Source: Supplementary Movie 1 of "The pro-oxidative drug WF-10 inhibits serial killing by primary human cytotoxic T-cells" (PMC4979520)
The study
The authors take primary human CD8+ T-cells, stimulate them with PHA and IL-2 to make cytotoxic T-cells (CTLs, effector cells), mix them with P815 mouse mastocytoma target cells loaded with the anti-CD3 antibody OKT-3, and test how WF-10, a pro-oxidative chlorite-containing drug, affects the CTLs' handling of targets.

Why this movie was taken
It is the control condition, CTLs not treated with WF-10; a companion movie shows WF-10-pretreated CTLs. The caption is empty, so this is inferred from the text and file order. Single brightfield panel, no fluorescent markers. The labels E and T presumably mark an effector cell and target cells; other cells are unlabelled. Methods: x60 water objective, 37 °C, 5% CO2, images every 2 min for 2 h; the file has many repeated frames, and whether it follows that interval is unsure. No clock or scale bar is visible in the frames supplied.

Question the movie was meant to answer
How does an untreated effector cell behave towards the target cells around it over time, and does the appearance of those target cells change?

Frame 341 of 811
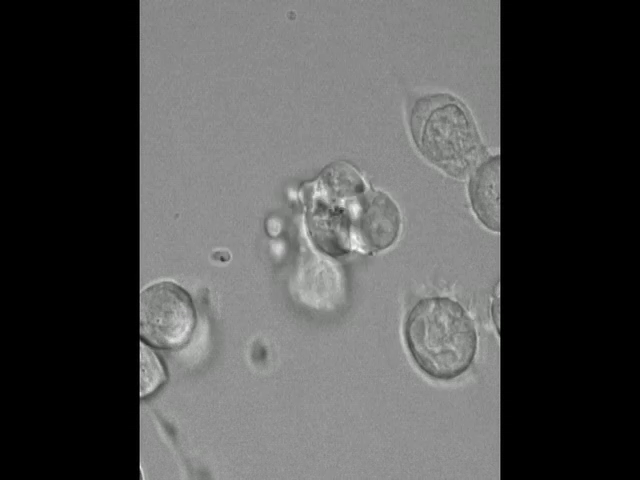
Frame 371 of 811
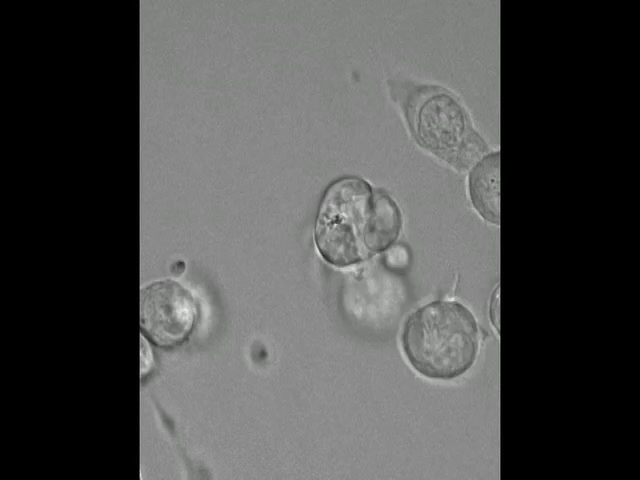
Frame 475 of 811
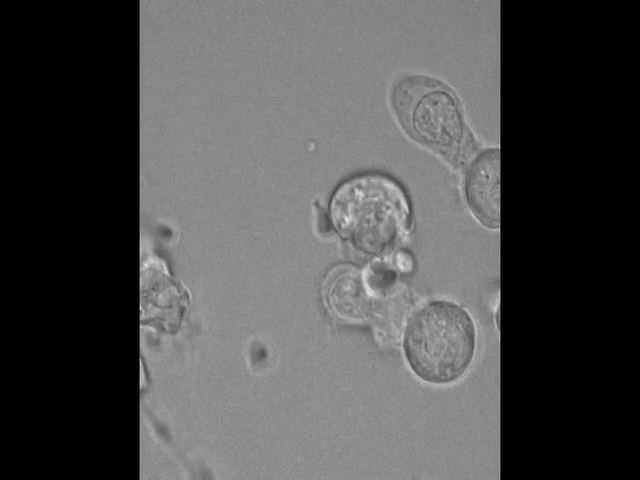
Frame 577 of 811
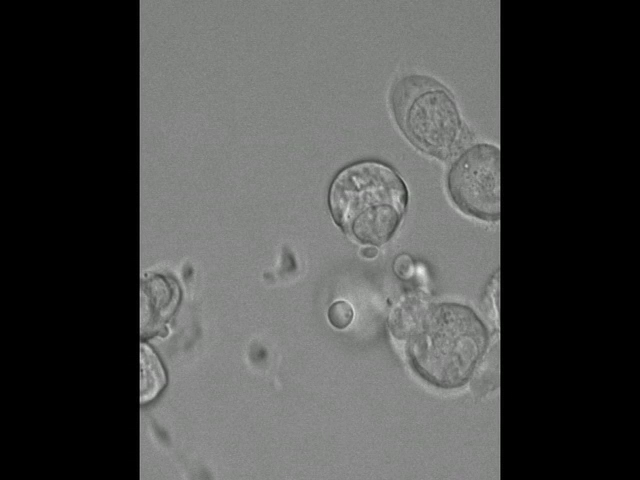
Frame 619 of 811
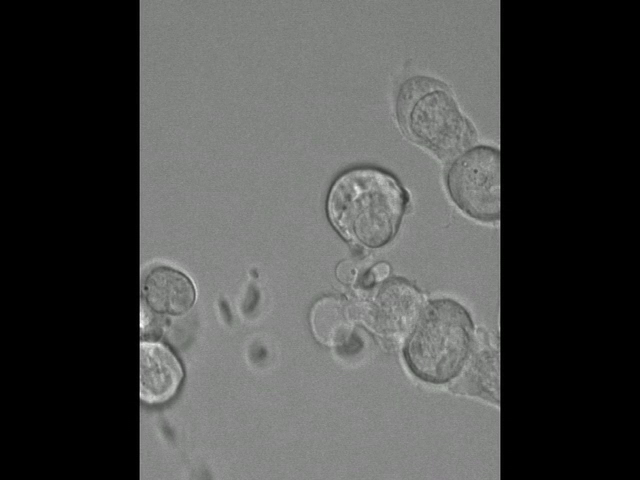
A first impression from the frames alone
A late-arriving lymphocyte becomes capped by, or embedded in, an already dying target and finally protrudes from it. Seen: the former small round cell presses flat against the corpse at 341-348. At 371-417 the corpse curves round it. At 556-577 a round, sharply outlined nucleus-like body sits in paler cytoplasm inside the corpse outline. It shifts position and by 721-764 looks fully surrounded. At 811 it sits at an opening in the cap. Inference: a cell-in-cell or deep-invagination event in which the host is a dying cell, or simple overlap in projection. A rival reading is that the round body is the target's own nucleus, with the lymphocyte lost from view. T-cell entry into live tumour cells has been reported, but a corpse as host would be less expected, and neither the background nor the assay predicts it.

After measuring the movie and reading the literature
A lymphocyte nests in a dying cell's remains
In one untreated control movie, one unlabelled lymphocyte-like cell crawls onto the bubbling remains of a killed cancer cell and sits in a pocket of them for about half an hour; a single brightfield plane does not show that it was ever fully enclosed.

When a cytotoxic T cell kills, the target bubbles and shrinks. In this untreated control, one further lymphocyte-like cell arrives at a target that is already blebbed. This is one event in two movies. The decisive tests, a z-stack with membrane and nuclear dyes, cannot be run on this file, and the one available test of a closed rim came out mostly against enclosure.

What is seen: using every distinct image, the small round cell polarises at frames 239-259, probes the corpse and lies against it by 319-349. The corpse lobes become one crescent, and from 389 a round body in paler cytoplasm sits in its concavity. The body is very probably that cell's nucleus: mostly 39-43 px across, against 40 px in the one clean measurement of the free cell. No such nucleus showed in the target's lobes beforehand, and no lymphocyte is seen leaving. Contours are hard to read at 419-489, and nothing is stained.

Is it ever inside? At 749-759 the nucleus is within 2 px of the composite's centre and looks surrounded. My first rim comparison, beside the nucleus against elsewhere, suggested closure, but at that offset it has no real direction. The weakest 60-degree sector of rim is 22 and 27 there, no stronger than in many side views (17-30 at 479-629); only 2 of 14 images at 639-769, frames 649 and 689, exceed 35.

An open pocket turning end-on fits better. From the side-view geometry it predicts a gap near 20 px, and 17-21 was measured. The nucleus moves between central and eccentric in single images, and the outline area does not step. Turning is inferred: the corpse's granule landmark could not be followed after 629, fringe polarity was undecided, and nucleus and rim both look fairly sharp when concentric, which counts against it. Neighbour sharpness excludes general focus drift. I put full enclosure at about 12%.

The passages read do not report the event, although Fig. 3b appears to print its field with the composite unlabelled. Figs 1, 2 and 4 and both supplements show nothing like it. Figure times suggest about 42 s per image, in conflict with the stated intervals. The companion movie has no second lymphocyte at the corpse and is not a fair test. The nearest opened paper, PMC3824662, describes killer cells entering live tumour cells; an already blebbed host is all that may be new here.

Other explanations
1. Full cell-in-cell entry and re-emergence (~12%, the enclosed part of the 85% above). For: concentric nucleus, sharp contours at 749-759, and a rim without a weak sector in 2 of 14 images, 649 and 689. Against: 12 of 14 images keep a weaker sector; fast swaps; end-on geometry predicts the same gap.
2. Plain overlap above or below without a pocket (~8%). For: single plane. Against: crescent with cusps in side view over ~20 images, and one rounded composite throughout.
3. The round body is the P815 cell's own nucleus (~4%). For: no nuclear stain; contours at 419-489 are hard to read. Against: no such nucleus in the lobes before docking, a matching size, and no lymphocyte seen leaving.
4. The arriving cell is a phagocyte or is engulfing the corpse (~3%). For: no identity marker. Against: it keeps its size and the corpse forms the outer edge.
5. Focus drift, splice or compression. Repeated frames accounted for and neighbour sharpness steady; rejected except for frame 811.

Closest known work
Nearest opened: PMC3824662 (passages): killer cells enter tumour cells, are wrapped in a vacuole and die by granzyme B, with time-lapse. Same: a cytotoxic lymphocyte within a target outline. Differs: host alive at entry, true vacuole, inner cell dies.
PMC9489212 (passages): tumour-in-tumour structures whose outer cell T cells often kill while the inner survives. Differs: inner cell is tumour, and entry precedes death.
PMC7247839 (passages): review of cell-in-cell forms in liver, including CD8 T cells invading hepatocytes. Differs: live host.
PMC7057271 (abstract only): live hepatocytes enclose CD4 T cells using lamellipodia or blebs.
What is left as new: only that the host is already blebbed when the lymphocyte arrives, in one event, with enclosure unproved. Nine searches of titles and abstracts found no such report; this does not exclude one in full text or older CTL literature.

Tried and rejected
Whole-field threshold segmentation merged the composite with neighbours. Composite area and a rim fraction did not separate the stages. The near/far rim comparison seemed to show closure at 749-759, but it has no valid direction there; the direction-free sector test did not confirm it, so the enclosure probability was lowered. Fringe polarity was undecided. Fixed-box sharpness of the embedded body did not differ between stages and includes corpse texture. Tracking the granule cluster through the turn failed after 629. Bottom-left cells were checked for a second case and could not be read at the image edge.

